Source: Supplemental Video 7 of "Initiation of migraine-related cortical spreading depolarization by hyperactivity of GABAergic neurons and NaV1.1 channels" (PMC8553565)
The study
The authors ask whether and how strong activity of GABAergic (inhibitory) neurons, or of the sodium channel NaV1.1, bears on cortical spreading depolarization, a slowly moving wave of intense depolarization linked to migraine aura. They use mouse brain slices, live mice, cell lines and a computational model.

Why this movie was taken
Light was restricted to a chosen area (1.1 mm2) so that recordings could be made inside it. The slice is from a VGAT-ChR2 mouse (4 to 6 weeks old), in which GABAergic neurons express the light-activated channel ChR2; neocortex was targeted. Blue light (470 nm) came in 100 ms pulses at 5 Hz. One panel of raw, label-free intrinsic optical imaging, in greyscale: there is no fluorescent reporter, and changes in tissue brightness are the signal. The stimulation light was not filtered out, so it can itself brighten the image, and it was not kept on throughout. Labels mark the spatial illumination and the extracellular recording pipette. Recorded at 5 images/s, shown at 50 images/s; clock in min:sec, 00:00 to 01:18. Scale bar 250 µm.

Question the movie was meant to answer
Does intermittent light activation of GABAergic neurons in a restricted area change the tissue's optical signal, and if so, when and where?

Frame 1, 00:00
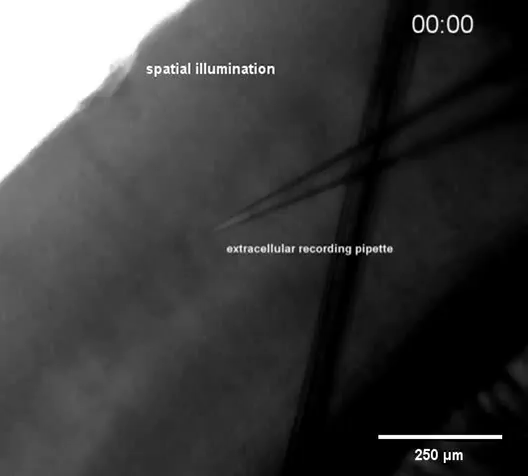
The system is a living slice of mouse neocortex, in which excitatory pyramidal cells, GABAergic interneurons and glia share a narrow extracellular space. The pial edge borders the bright bath, and the cortex extends inward to a dark, light-blocking band, probably the white matter. The recording pipette tip sits roughly 350–400 µm below the pia, probably in layer 2/3 or 4, where it can pick up local spiking and slow field shifts.

Interneurons normally restrain pyramidal cells by releasing GABA, while pumps and astrocytes clear the potassium that spiking releases. Here only GABAergic neurons carry ChR2, so blue pulses should make them fire directly. The test is whether driving them hard in a small area simply quiets the network, or loads the extracellular space with enough potassium to depolarize neighbouring cells together. In other slice work, spreading depolarization changes light scattering as cells swell, so label-free brightness can report it, although unfiltered stimulation light can also brighten the tissue.

At this moment the cortex appears to be at baseline: its grey level varies only gradually, with no illuminated patch and no sharp front around the pipette. A single frame cannot show membrane potential or firing, so this is the reference for later change.

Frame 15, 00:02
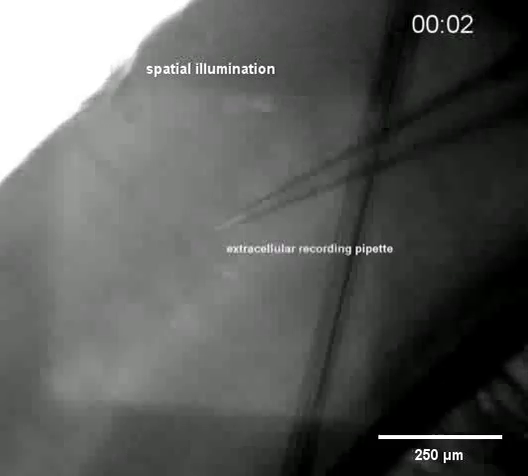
GABAergic neurons inside the chosen area are now receiving the blue light. A straight-edged patch first brightens within a fraction of a second of the start, lasts about a second, disappears, and returns late in 00:02. It spans most of the cortical depth from near the pia toward the white matter, with the pipette tip inside it. The brightening is the stimulation light itself: it appears and vanishes within an image or two, keeps fixed edges, and leaves the cortex close to its starting grey level whenever it is off. Cells swelling or depolarizing together would not switch that abruptly along a straight border.

In ChR2-expressing interneurons, light opens the channel within milliseconds and cations enter, so these cells are probably already firing and releasing GABA onto pyramidal cells, though neither shows here. Each spike also lets potassium out, but after only about three seconds pumps and astrocytes probably still keep pace. That fits the absence of any front or lasting scattering change, so there is no sign of spreading depolarization yet.

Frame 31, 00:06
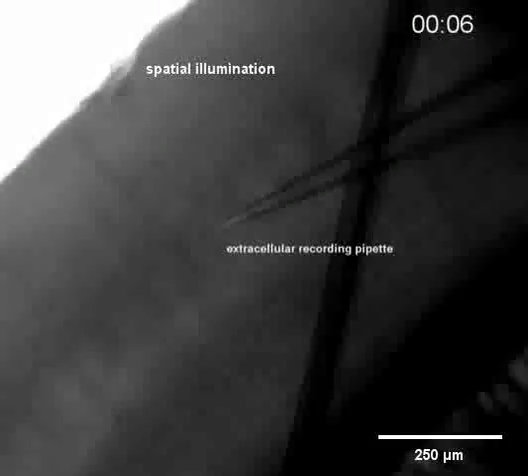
GABAergic neurons are still under the pulsed-light protocol, and the cortex shows no optical response that outlasts the light. The illuminated patch disappears, returns and disappears again with the same straight edges, and each time it goes the tissue around the pipette drops back to a similar dark grey, with no expanding front. Lasting cell swelling should have left some brightness or darkness behind, so the network has probably not entered spreading depolarization.

A dark image need not mean the interneurons are resting. Pulses and camera both run at about 5 per second, so the camera may simply fall between pulses; my earlier reading of the dark images as the light being off was therefore too firm.

If pulses continue, the interneurons are probably firing repeatedly, with GABA restraining pyramidal cells while potassium accumulates faster than it is cleared. Neither is visible here, and any build-up has not yet produced a clear scattering change.

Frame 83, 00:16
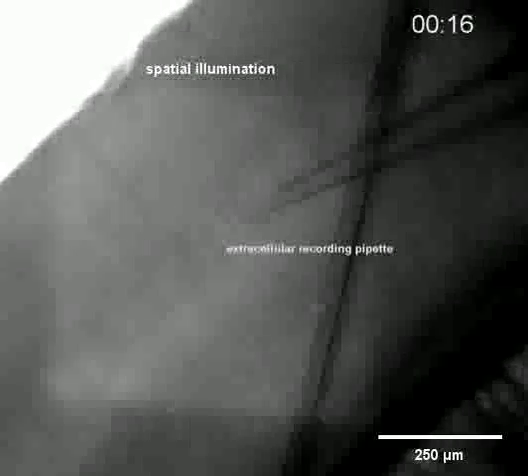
Ten more seconds of the light protocol have still not tipped the cortex into spreading depolarization that can be seen optically. Whenever the patch fades, around 00:11, 00:13 and again at 00:15, the tissue inside it returns close to its earlier dark grey, and at 00:16 it is lit again within the same straight borders. No front leaves the area, and the small blotches near the pipette are no larger than the compression noise. Because the current image is lit, a weak scattering change at this moment could be hidden.

At 00:09 the patch is only partly bright, which favours pulses drifting in and out of step with the camera's exposures, so the GABAergic neurons are probably being driven throughout.

If so, they have had over ten seconds of repeated depolarization. Extracellular potassium is probably rising locally, while pumps, astrocytes and diffusion into unlit cortex still hold it below the level at which neurons depolarize together. The movie measures neither potassium nor firing.

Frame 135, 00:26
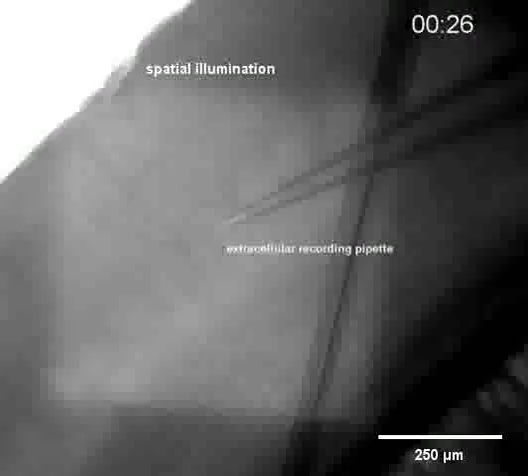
The cortex shows no optical sign of spreading depolarization after about 25 seconds of the light protocol. The patch keeps alternating, about one second lit and one second dark, and in the dark images at 00:17, 00:19, 00:21, 00:24 and 00:26 the tissue around the pipette stays near its earlier dark grey with no front.

Each lit period is a little brighter than the last, so that by 00:26 the patch is clearly brighter than at 00:16, while the dark images between do not follow. Cell swelling should have altered both. More stimulation light reaching the camera explains the rise better, and the gain is uneven, strongest toward the deep side of the patch. A weak early scattering change could still be masked.

If the GABAergic neurons are still following the pulses, each firing bout adds potassium that pumps, astrocytes and diffusion must remove. Probably the network remains below the threshold for collective depolarization, but the margin cannot be seen here.

The straight bar under the pipette is probably a slice-anchoring thread, since it catches the stimulation light; the white matter lies deeper.

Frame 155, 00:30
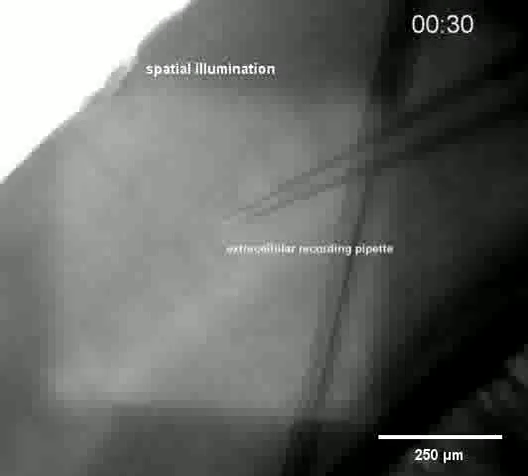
The cortex still shows no sustained optical response, so it has probably not entered spreading depolarization after half a minute of the light protocol. The patch drops out briefly at 00:28 and again at 00:30. Both times the tissue around the pipette falls back to a similar dark grey, with no lasting bright or dark area and no front crossing the light's borders. A small dark spot near the pipette at 00:28 is gone within a second, too brief and isolated to count as the start of a wave.

In the lit images after 00:28, the pipette tip loses its bright glint. Slight tissue swelling could do this, but so could a small focus shift or compression, so it is only something to watch.

If the GABAergic neurons are still following the pulses, they are probably adding potassium to the shared extracellular space while pumps and astrocytes work to remove it. Because spreading depolarization is a threshold event, the tissue could be close to tipping and look much the same.

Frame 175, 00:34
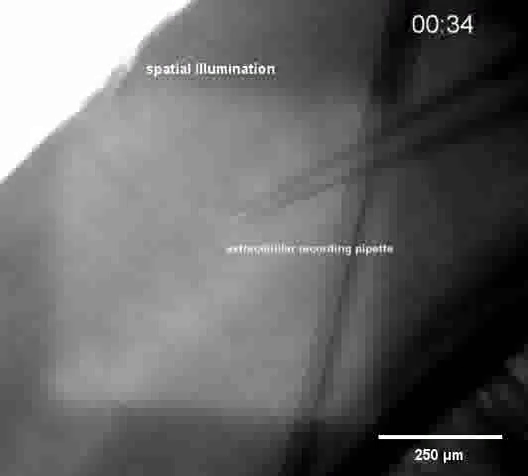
The cortex still shows no sign of spreading depolarization at 34 seconds. The patch drops out around 00:32 and again just before the current image. Each time the tissue around the pipette falls back to dark grey, with no lasting change in scattering and no front moving into unlit cortex. The second dark image looks marginally lighter, but the difference is diffuse and within compression variation, so it is not evidence of cell swelling.

The pipette tip's glint returns at 00:32–00:33, which weakens the swelling explanation I offered for its loss; the tip's blur at 00:34 is probably compression too.

If the GABAergic neurons are still following the pulses, they have been driven for about half a minute. The unchanged signal means only that any potassium load has not produced collective swelling large enough to see. Clearance may be keeping up, or the interneurons may be firing less as their sodium channels inactivate; the pipette recording could separate these, but the images cannot.

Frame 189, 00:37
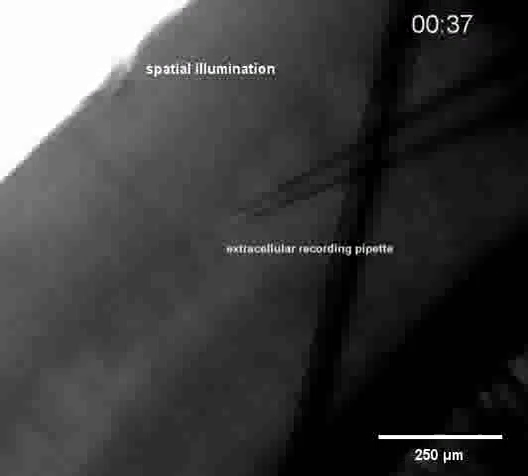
The cortex still shows no lasting optical response after 37 seconds of the light protocol, so spreading depolarization has probably not begun. When the patch is absent at 00:35–00:36, and again at 00:37, the tissue around the pipette returns to a similar dark grey. The faint bands running parallel to the pia look the same inside and outside the lit area. A wave of swelling cells would be expected to disturb that pattern and cross into unlit cortex, and neither happens. A small bright fleck near the pipette at 00:35 does not last, so it is not a starting focus.

The patch is only partly bright at 00:36 before returning fully at 00:37, which again fits pulses drifting against the camera's exposures. The GABAergic neurons are therefore probably still being stimulated, although how well they follow each pulse is unknown. Any potassium they have added has not yet produced visible collective swelling.

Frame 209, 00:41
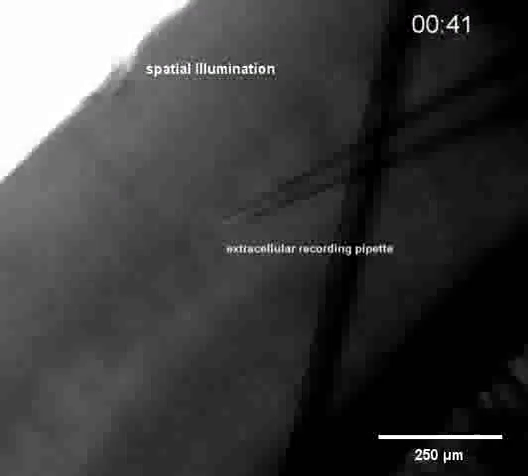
The cortex still shows no lasting optical response at 41 seconds, so spreading depolarization has probably not started. The patch is lit at 00:39 and again at 00:41. After each lit image the tissue around the pipette falls back to nearly the same dark grey as at 00:37, and the bands parallel to the pia are unchanged. In other cortical preparations these waves travel at roughly 2–5 mm/min, so one already under way would have moved about 130–330 µm in these four seconds, around the length of the scale bar. No such front appears inside or outside the lit area. The pipette tip looks a little longer, but the cortex beside it does not change, so this is probably compression rather than swelling.

The GABAergic neurons are probably still being driven. Any potassium they release may still be matched by uptake and diffusion, or may be building up without visible swelling; these images cannot tell which.

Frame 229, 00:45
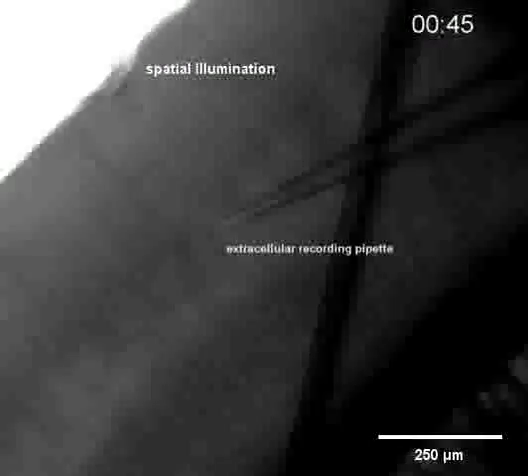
The cortex shows no clear optical response by 45 seconds, so collective depolarization has probably not begun. The patch lights up at 00:43 and again at 00:45 within its usual borders. Between and after these, the tissue around the pipette drops back to nearly the same dark grey as at 00:41. In the last image the tissue beside the pipette tip may be slightly darker and its mottling finer, but the difference is faint, has no boundary and is no larger than the variation between recent dark images. It is worth watching, not yet a sign of altered scattering.

The GABAergic neurons are probably still being driven. In other work, starting a spreading depolarization requires a minimum volume of tissue to depolarize together. Here potassium can diffuse from the lit area into the unlit cortex around it, which may help delay that point, although these images measure neither potassium nor its movement.

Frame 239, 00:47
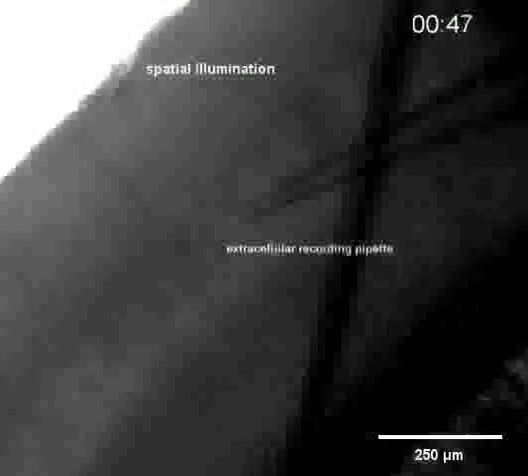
The cortex again shows no optical response that outlasts the light, so spreading depolarization has probably not begun by 47 seconds. The patch is absent through early 00:46, lit from later in 00:46 into 00:47, then gone, and the tissue around the pipette settles back to nearly the same dark grey. The slight darkening beside the tip that I flagged at 00:45 neither deepens nor spreads, which weakens it as an early scattering change. The pipette's blurred outline in the current image comes with the abrupt switch-off and is probably compression, not swelling.

The GABAergic neurons are probably still being driven, and any potassium they release has not yet recruited enough neighbouring cells to swell visibly. A modest potassium rise or altered firing could be present without showing here.

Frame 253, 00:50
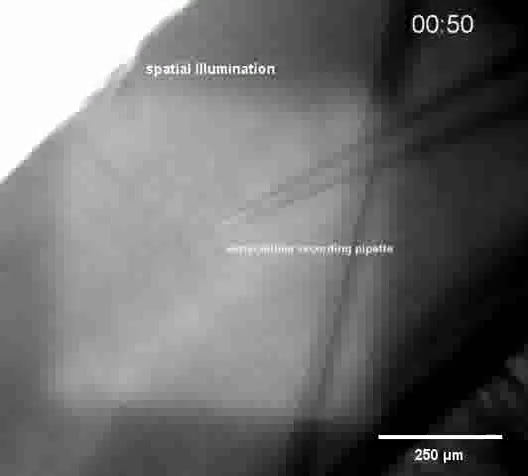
The cortex still shows no optical response that outlasts the light at 50 seconds, so spreading depolarization has probably not begun. The patch lights late in 00:48, fades through a half-bright image at 00:49, and is gone at the start of 00:50 before returning. In that dark image the tissue around the pipette is back to nearly the same grey as at 00:47, the bands parallel to the pia are intact, and no front has entered the unlit cortex. The slight darkening flagged at 00:45 beside the tip has still not grown.

The graded fade again fits pulses drifting against the camera's exposures, so the GABAergic neurons are probably still being driven. If they still fire with the pulses, their potassium load has not yet made neighbouring cells swell visibly. The current image is lit, so a weak change starting now could be masked until the next dark image.

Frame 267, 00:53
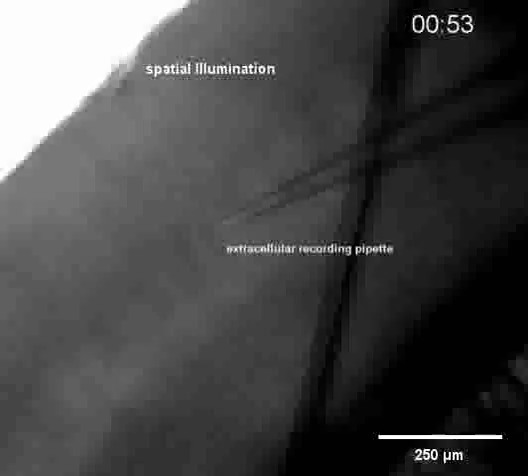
The cortex may be slightly brighter in the latest dark images, but stray stimulation light explains this better than swelling cells, so spreading depolarization has still not clearly begun at 53 seconds. With the patch absent at 00:51, the tissue around the pipette returns to its usual dark grey. It is a little lighter early in 00:52, before the patch lights fully, and again at 00:53 after it fades. The thread beneath the pipette also looks thinner and paler-edged in both images, as it does in fully lit ones. Cell swelling would not be expected to change the thread, so a small overlap between pulse and exposure is the likelier cause.

No front separates altered from unaltered cortex, and the bands parallel to the pia persist. The GABAergic neurons are probably still being driven. A weak, diffuse scattering increase cannot be excluded; it would have to persist in a fully dark image, or spread beyond the lit area, to count as a tissue response.

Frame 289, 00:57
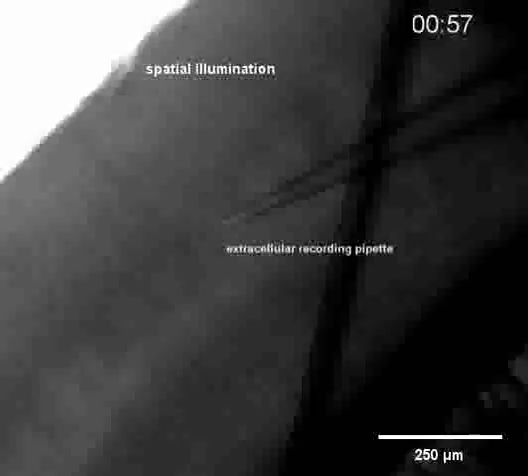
The cortex has not kept the slight brightening I flagged at 00:52–00:53, so spreading depolarization has still not visibly begun at 57 seconds. The tissue around the pipette is back to its usual dark grey later in 00:53, and again from 00:55 into 00:56 after a lit period at 00:54. The thread turns broad and dark again at the same times. Swollen cells would not be expected to recover so quickly in step with the thread, so this supports stray stimulation light as the cause.

The lit patch at 00:54 is the brightest so far, and the next one, from 00:56, is slightly dimmer. The dark images do not follow that swing, so it belongs to the light and not to the cells. The dark image at 00:57 shows no boundary or front inside or outside the patch's borders. The GABAergic neurons are probably still being driven. After nearly a minute, any potassium they release has not led to visible collective swelling, whether because clearance and diffusion keep up or because their firing has weakened.

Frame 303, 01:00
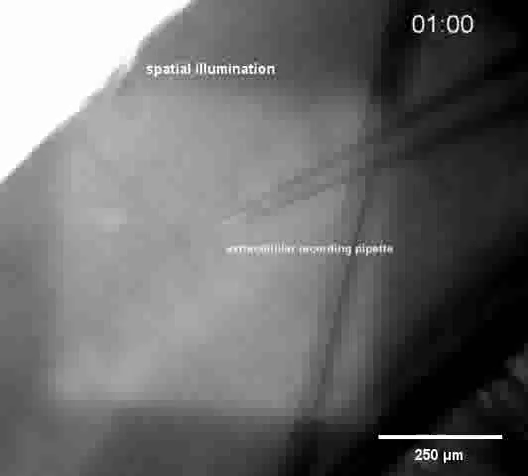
The cortex shows no clear optical response by one minute, so spreading depolarization has probably not begun, though one small spot now deserves attention. The patch is absent into 00:58, lit until 00:59, then gone. In that dark image the tissue around the pipette is back to nearly its usual grey, with no front in lit or unlit cortex.

The patch returns through a half-bright image, and in the current lit image a small brighter spot appears about 200 µm below the pia, probably in layer 2/3, and roughly 235 µm from the pipette tip. It was absent from the lit images at 00:58–00:59. A local start of cell swelling could look like this, but so could compression, as with the earlier fleck and spot that vanished. A true focus should persist when the patch is dark and then expand.

The GABAergic neurons are probably still being driven, so a threshold crossing remains possible.

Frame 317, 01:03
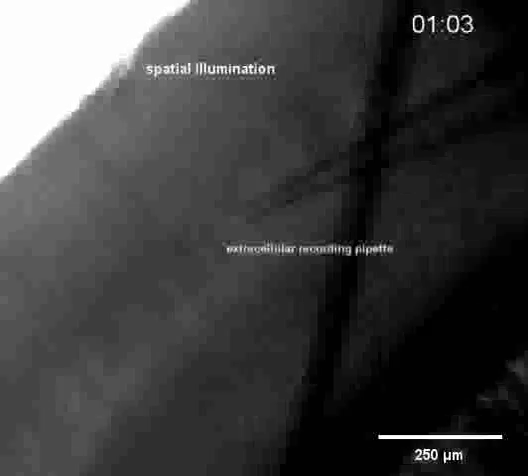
The cortex has not developed the small bright spot from 01:00 into a focus, so spreading depolarization has still not visibly begun at 63 seconds. The spot is already gone from the next lit image within the same second, and nothing marks its place in the dark images at 01:01 and 01:03. A patch of swelling cells would be expected to outlast that and enlarge, so the spot was most likely compression.

The tissue around the pipette returns to its usual dark grey at 01:01, lights again at 01:02, then fades through a half-bright image to nearly the same grey at 01:03. The paler band running parallel to the pia in the deeper cortex looks the same in both dark images, so it is standing tissue structure and not an advancing front.

The GABAergic neurons are probably still being driven, but any potassium they release has not yet recruited their neighbours into visible collective swelling.

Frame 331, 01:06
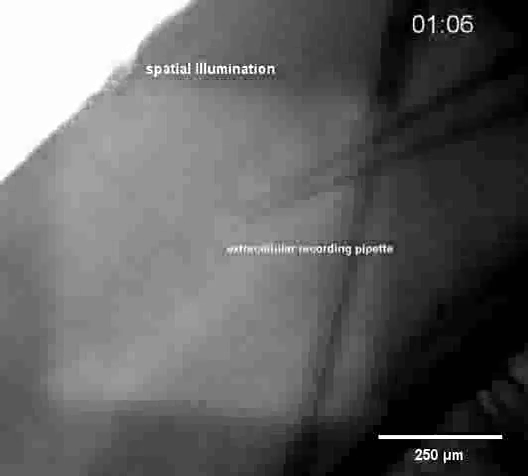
The cortex still shows no optical response that outlasts the light at 66 seconds, so spreading depolarization has not visibly begun. The patch is absent at 01:03, lit during 01:04, gone early in 01:05, then back through a dimmer image to full brightness at 01:06. In the 01:05 dark image the tissue around the pipette is close to its 01:03 grey, with no front inside or outside the lit area, and the pipette tip is sharply outlined again, so its earlier blur was not swelling. The paler deep band keeps its place whether lit or dark, which supports reading it as standing tissue structure.

The GABAergic neurons are probably still being driven. Any potassium they release may be cleared or diluted into unlit cortex, or their spiking may have weakened; the images cannot separate these. Because the current image is lit, a weak scattering change starting now could be masked.

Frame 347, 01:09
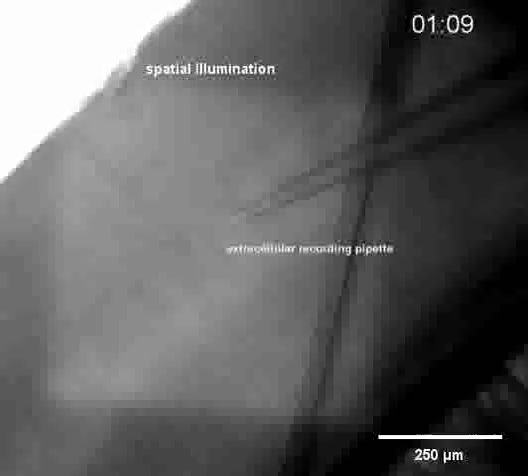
The cortex still shows no abrupt or spreading optical response at 69 seconds, so spreading depolarization has not visibly begun. The tissue around the pipette returns to about its usual dark grey later in 01:06, lights again at 01:07, then passes through a half-bright image at 01:08 back to nearly the same grey. That dark image helps with the masking I worried about at 01:06: no focus has formed and no front has entered the unlit cortex. The faint mottling beside the pipette in the current lit image is no stronger than earlier compression noise.

One slower change is at the edge of detection. The superficial and middle depths of the lit area are about 2% brighter than in the first 20 seconds, measured against unlit cortex. If real, this could be mild swelling of cells or astrocytes as potassium builds up; drifting stray light could mimic it.

The graded fade again suggests that the GABAergic neurons are still being driven. Potassium may be balanced by clearance and diffusion, or may be rising slowly below threshold.

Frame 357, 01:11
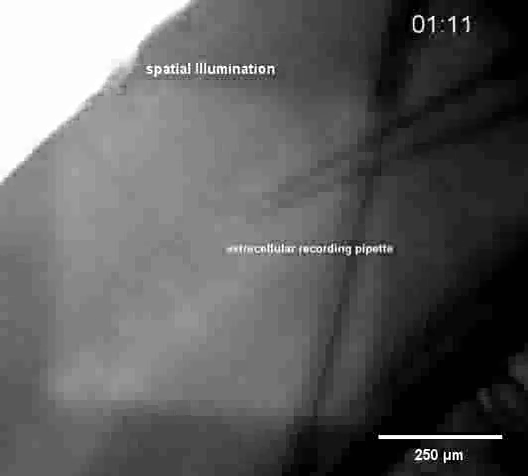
The cortex still shows no spreading optical response at 71 seconds, so spreading depolarization has not visibly begun. The patch goes dark at 01:10, and the tissue around the pipette holds nearly its usual grey there, with no front in lit or unlit cortex and the paler deep band in place. The light then returns through a half-bright image to full brightness at 01:11. A small bright fleck beside the pipette late in 01:09 is gone in the next image, too brief for a focus of swelling cells.

The lit and dark stretches have alternated regularly so far, with a full cycle of about two seconds. That regularity, with half-bright images at many of the changes, is what a 5-per-second pulse sampled by a 5-per-second camera would give, so the interneurons are probably being driven without real pauses. In related slice work, light delivered to VGAT-ChR2 neurons did not put them into depolarization block before spreading depolarization (PMC12136302). Continued spiking, and continued potassium release, are therefore more likely than silenced interneurons, though the images record neither, and the current lit image could mask a weak change.

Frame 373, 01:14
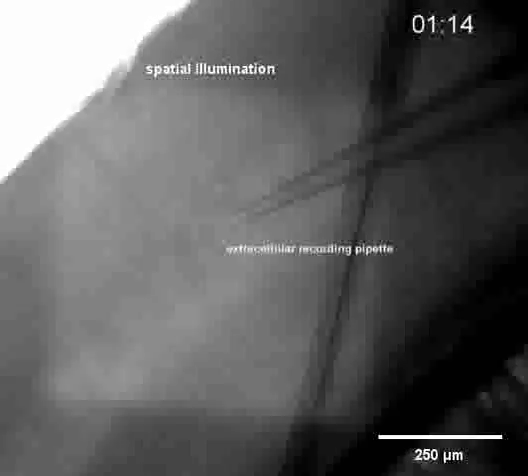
The cortex still shows no spreading optical response at 74 seconds, so collective depolarization has not visibly begun. The patch goes dark late in 01:11, relights late in 01:12, is dark again through 01:13 and is lit at 01:14. The dark images on either side of the 01:12 lighting match closely around the pipette, so that bout of light left no step in scattering behind.

The slow trend persists, however. By 01:12 the superficial and middle depths of the lit area are about 2–3% brighter than at 00:18, while the deepest lit cortex and the unlit cortex have barely changed. In other slices, potassium puffs just below threshold cause small, slow, non-spreading optical changes (PMC10408042), so this may be cells and astrocytes loaded with potassium but not yet tipped over; confidence is modest.

A wave is unlikely to have been hidden by the lit images. At 2–5 mm/min, crossing this roughly 1 mm field would take about 12–30 seconds, while recent dark views come every few seconds and include unlit cortex. The GABAergic neurons are probably still being driven.

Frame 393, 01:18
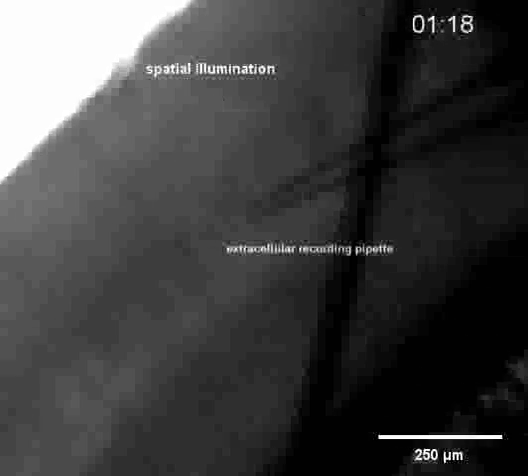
A patch of cortex around the pipette has now begun a spreading-depolarization-like optical change. In the dark images of 01:15 the tissue on the pial side of the pipette shaft is only just brighter than before. By 01:17 it forms a faint crescent about 10% brighter than in earlier dark images, mostly 100–200 µm from the tip and probably in layer 2/3. At 01:18 the crescent is stronger, has moved further toward the pia, and persists with the light gone. Stimulation light cannot explain this, because the crescent is curved, lies inside the straight borders and outlasts the pulse. Cells swelling together would brighten the tissue in this way.

The tissue right beside the shaft stays near its earlier grey, as if the change began there and is already moving outward.

After more than 75 seconds of pulses, the interneurons have probably released potassium faster than pumps, astrocytes and diffusion could clear it, so that neighbouring pyramidal cells and interneurons depolarize together. Models and related slice work support potassium from GABAergic spiking as the trigger (PMC8345895, PMC12136302). The movie records neither potassium nor voltage; the pipette's slow potential would confirm depolarization.

